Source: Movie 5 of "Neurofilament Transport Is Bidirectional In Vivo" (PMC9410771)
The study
The authors dissect peripheral nerves from hThy1-paGFP-NFM transgenic mice, which express low levels of a photoactivatable GFP-tagged neurofilament protein in neurons. They activate the tag with 405 nm light in a short stretch of myelinated axons and follow the fluorescence in and beside that stretch, comparing ages, nerve locations and a glycolysis-inhibitor treatment.

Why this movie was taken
It is the 4-week-old example in the age series (2, 4, 8 and 16 weeks): tibial nerve from a heterozygous male, desheathed and perfused with oxygenated saline at 37°C. Single-panel greyscale spinning-disk confocal view with a 100x objective; brightness reports activated paGFP-NFM. Several axons run horizontally, separated by their myelin sheaths. Proximal (towards the cell body) is left, distal is right. Each activated segment was 40 µm long; no scale bar. Single neurofilaments cannot be resolved. One frame every 30 s for 30 min; the clock is minutes:seconds, and 00:00 is 1 min after activation. Intensities are not corrected for photobleaching.

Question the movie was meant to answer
How does the fluorescence in the activated segments, at their two edges and in the neighbouring axon, change over time, if at all?

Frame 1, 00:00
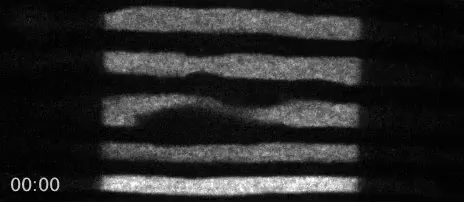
Five myelinated axons lie side by side in this tibial nerve, each packed with neurofilaments: long, space-filling polymers, including NFM, that support axon calibre. In other work, neurofilaments move along microtubules on kinesin and dynein motors in brief, fast runs separated by long pauses, in both directions but with a net drift toward the axon tip. Some paGFP-NFM is built into these polymers, so activation marks those lying in one 40 µm stretch while their neighbours stay almost dark. Filaments that leave should dim the stretch and carry signal past its proximal and distal edges, while unmarked ones replace them. Bleaching would also dim it, but would not brighten the flanks.

One minute after activation, nearly all the tagged protein is still where it was marked. Signal fills each axon's width and ends at steep edges. The flanks already show the axons faintly, at less than a tenth of the segment's brightness beyond the first few micrometres; axons in these mice glow weakly even before activation, from autofluorescence and unconverted tag (PMC10035772). So later transport has to be read as a gain over this glow. The steep edges suggest that little of the tag is freely diffusing, since soluble protein would already have spread. The dark gaps are mainly myelin and extracellular space. The lowest axon shines brightest, probably because it has more tagged protein or lies better in focus. The middle axon narrows and blurs partway along, perhaps indented by a Schwann cell structure or bending out of the optical section.

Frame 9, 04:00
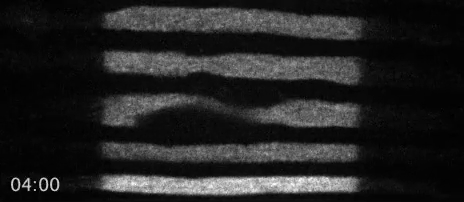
A small share of the marked neurofilaments has probably begun to leave the activated stretch, while most stay put. Signal just outside the edges rises above the faint glow already there at the start. The gain is clearest in the lowest axon, within about 5 µm of both edges, and also shows distally in the upper two axons and proximally in the middle one. It is tiny: averaged over five axons, the first 5 µm of each flank gain only about 1% of the segment's starting brightness or less. Bleaching cannot add signal there, so departure in both directions fits best, though single axons differ too much to say which direction dominates. Slow diffusion of a small soluble pool could contribute.

The segments dim by about 8%, far more than the flanks gain. Most of that is therefore probably bleaching, with departure a minor part. The edges soften a little but stay steep, which fits a population in which most polymers are paused at any moment and only a few are running. The axons keep their outlines, including the narrowed middle one, so neither swelling nor gross movement of the tissue explains the change.

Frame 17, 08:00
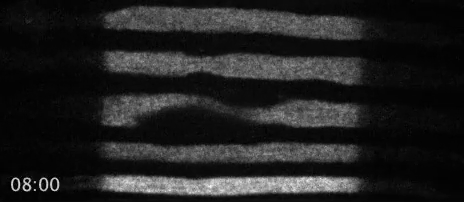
Marked neurofilaments probably go on trickling out of the segment, a few at a time. Between 4 and 8 minutes, the paGFP-NFM haze next to the edges gains a little more in several axons rather than mainly the lowest, on both the proximal and distal sides, and it fades with distance. The activated segments dim by another 7% or so of their starting signal, and their edges soften without shifting along the axon. The marked population is therefore not sliding distally as a block, which fits filaments that start and stop independently.

The outermost 2 µm of the segments have now lost about 5% more than the interior, on average, at both ends. Exchange across the edge does this: marked filaments step out and unmarked ones step in, with short-range diffusion as another possible contributor. The interior dims almost evenly, at about 2% per minute, as bleaching would make it do. Neither direction clearly dominates yet. Axon calibre holds steady, as expected if unmarked filaments arrive to replace those leaving, although that exchange is invisible here.

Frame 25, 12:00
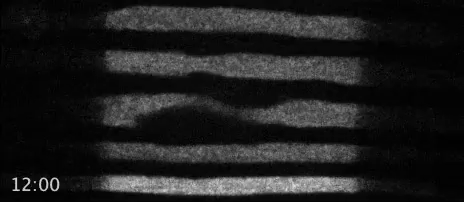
The marked neurofilaments probably continue their slow exchange with the adjoining stretches of the same axons, and most are still where they were activated. From 8 to 12 minutes the segments fall from about 85% to 78% of their starting paGFP-NFM signal, with no sudden step. The haze beside the distal edges still gains slightly on average, while the proximal haze only holds. Bleaching alone would fade segment and flanks alike, so a haze that holds or gains fits continued arrival of filaments from the segment, although signal this weak makes that tentative. Filaments that run far would also spread thinly, keeping the flanks dim.

The edges stay in place, so there is still no bulk distal shift. In the middle axon, marked protein does not visibly pile up on either side of the narrowing. That gives no sign of a traffic block there, but with both sides marked, filaments crossing the narrowing would be hard to detect. The steady axon outlines argue against swelling or degeneration.

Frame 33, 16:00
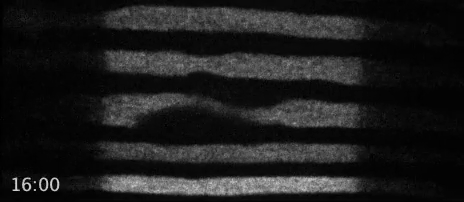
The neurofilaments show no visible change of pace. From 12 to 16 minutes the activated segments fall to about 71% of their starting paGFP-NFM signal, at the same 2% per minute as before, and the flanking haze has on average stopped gaining; only the distal flank of the lowest axon still brightens. Departures may now just balance bleaching in the flanks. Seventeen minutes after activation, most marked filaments are probably still where they were tagged. In adult mouse tibial nerve, a related photoactivation study put the average drift at only 0.06 mm per day, with filaments pausing more than 99% of the time and sometimes for an hour or more off their tracks (PMC10035772). A large paused pool like that probably explains the persistence here.

The haze stays within the paths of the axons and the gaps between them remain dark, so the tag is spreading along each axon rather than leaking out. The gain since the start is on average larger distally than proximally, which would suit a net distal drift, but it is only a few per cent of the segment's signal and axons differ.

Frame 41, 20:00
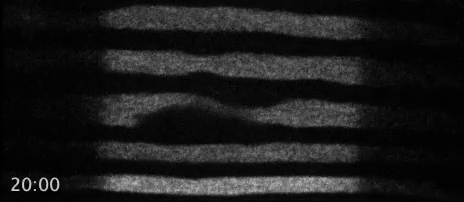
The neurofilaments show no new behaviour, and most marked ones probably remain in place 21 minutes after activation. From 16 to 20 minutes the segments fall to about 66% of their starting paGFP-NFM signal, while the faint haze in both flanks stays nearly level, so it stands out more only because the segments beside it are fading. A haze that holds while its source dims still fits a small continuing supply of filaments. The segments' loss keeps to a constant fraction per minute, as bleaching by repeated exposures would, whereas filaments leaving from a mixture of mobile and long-paused states should leave more slowly with time.

In the middle axon, the narrowed stretch dims no faster than the wide parts on either side, so marked filaments are neither cleared from it nor held up beside it in any detectable way. Its blurred border has been there from the start. All five axons keep their outlines, which argues against swelling or shrinkage.

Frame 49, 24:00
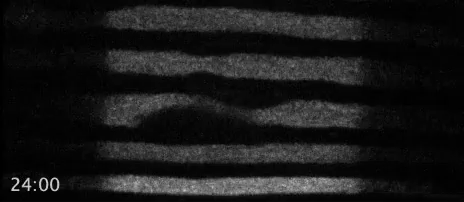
The marked neurofilaments still show no change of pace, and 25 minutes after activation most probably remain where they were tagged. From 20 to 24 minutes, paGFP-NFM signal in the five axons falls to about 60% of its starting level. The haze persists in both flanks but slips a little rather than gaining, so fresh arrivals no longer outweigh bleaching there. The edges are now clearly softer than at the start, and the outermost 2 µm of the segments have lost about a tenth more than the interior at both ends. That local exchange across the edges is better evidence of movement than the overall dimming, which bleaching could largely produce.

In the middle axon, the narrowed stretch fades in step with the wide parts or slightly less. With no pile-up on either side and the wide parts keeping their calibre, nothing points to faster transport, blockage or loss of filaments at the narrowing. The neighbouring axons keep their outlines, so there is still no sign of swelling or degeneration.

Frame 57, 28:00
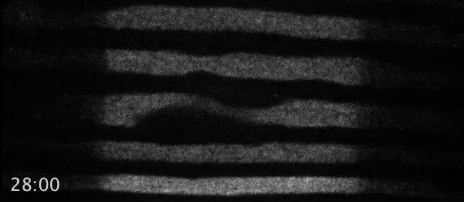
The neurofilaments show no new behaviour: 29 minutes after activation, most marked polymers probably still lie where they were tagged. From 24 to 28 minutes the segments fall from about 60% to 55% of their starting signal, the same fractional rate as before. The haze remains in both flanks without gaining. Slow departure continues to be plausible, but a decline this regular is mostly what bleaching would give. No gap opens within a segment, and no marked block advances distally, as expected if most filaments stay paused.

The middle axon's narrowed stretch keeps its shape and its brightness relative to the wide parts. A faint speck in the sheath region beside its distal wide part, seen weakly and on and off earlier, brightens again from about 26 minutes without moving away. It could be an organelle or autofluorescent material in the Schwann cell that drifts in and out of focus. Calibre holds steady, with no sign of swelling.

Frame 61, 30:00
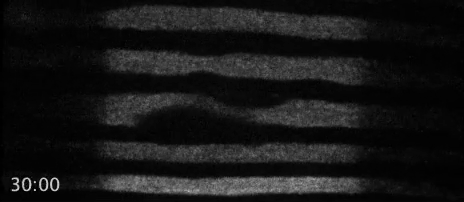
The neurofilaments do not visibly change their behaviour in these last two minutes. Further loss of paGFP-NFM signal from the segments is small, and the haze in both flanks holds without a clear gain. In the middle axon the bend keeps its shape. The speck beside it fades again but keeps its place, so it is probably a fixed structure near the focal limit rather than moving cargo.

Over the half hour the segments lost about half their signal at a steady 2% per minute, their edges softened but stayed put, and the flanks gained a few per cent at most, early on. A steady creep at 0.06 mm per day, the average drift reported for adult tibial nerve (PMC10035772), would carry the whole marked block a little over 1 µm distally. The edges shift by no more than about 0.6 µm and not together in that direction; they blur instead. The marked population therefore seems to disperse through a few independent, probably bidirectional movements while most filaments pause. Much of the dimming is probably bleaching: a glycolysis-inhibited nerve filmed in the same study dims about as much. How large the departure is, and whether distal movement dominates, needs bleach-corrected measurements.

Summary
Neurofilaments fill these myelinated axons and support their calibre. In other work, motors carry them along microtubules in brief runs, in either direction, separated by long pauses. At 00:00, one minute after activation, paGFP-NFM marked the filaments in a 40 µm stretch of five axons. The edges were steep and the flanks showed only a faint glow, as expected from unconverted tag and autofluorescence (PMC10035772), so little of the tag was freely diffusing.

By 04:00 signal just past the edges had risen slightly, clearest in the lowest axon, and by 08:00 in several axons. It levelled off at about 12:00 and then held or slipped. The segments lost about half their signal by 30:00, at a steady 2% per minute. Their edges softened, with the outermost 2 µm losing somewhat more than the interior, but stayed in place, and no marked block moved distally. Most marked filaments therefore probably stayed paused while a few left independently, and much of the dimming was probably bleaching. All five axons kept their outlines, and the middle axon's narrowed stretch dimmed no more than the rest.

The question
The movie answers it partly. The activated segments lose signal steadily, to about 92% at 04:00, 85% at 08:00, 71% at 16:00 and just over half at 30:00. Both edges soften, roughly one and a half times to twice as wide by the end, without a shared shift. The adjoining, unactivated stretches of the same axons are faintly visible from the start. Averaged over five axons, the first 5 µm past the edge gain about 2 to 3% of the segment's starting brightness distally and about 1% proximally, most of it by 08:00 to 12:00, with no gain after that.

The flank gain and the extra loss at the edges show that some tagged protein crossed the edges, which bleaching cannot explain, and neurofilament transport in both directions is the likeliest cause. The larger distal gain fits a net distal drift, but axons differ and the values are uncorrected. The overall dimming is weak evidence for transport: a glycolysis-inhibited nerve from an 8-week-old in the same study dims about as much over 30 minutes and also softens and gains flank signal. Transport rate, true directional bias and any age effect cannot be read from these intensities.

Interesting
1. The middle axon narrows sharply where dark material bulges against it, and the second axon has a shallower notch. These could be Schwann cell indentations or myelin folds, and filaments might have to pass faster or more densely packed. The narrowing is clear at 00:00, but its cause is a guess, and its signal falls no faster than that of the wide parts. Myelin labelling with z-stacks, then activation on only one side, would test it.

2. The lowest axon is brightest although it is slender. Its neuron may express more transgene, or its neurofilaments may be more densely packed. The difference is clear, but focus could contribute. Z-stacks followed by electron microscopy of the same axons would separate these.

3. The segments dim almost evenly in their interior but up to a tenth more in their outermost 2 µm. Exchange may be confined near the edges because most filaments move little in half an hour, with bleaching setting the even part. Diffusion could also act first at the edges, and axons differ, so confidence is moderate. Activating segments of different lengths, and measuring bleaching in a fully activated field, would distinguish them.

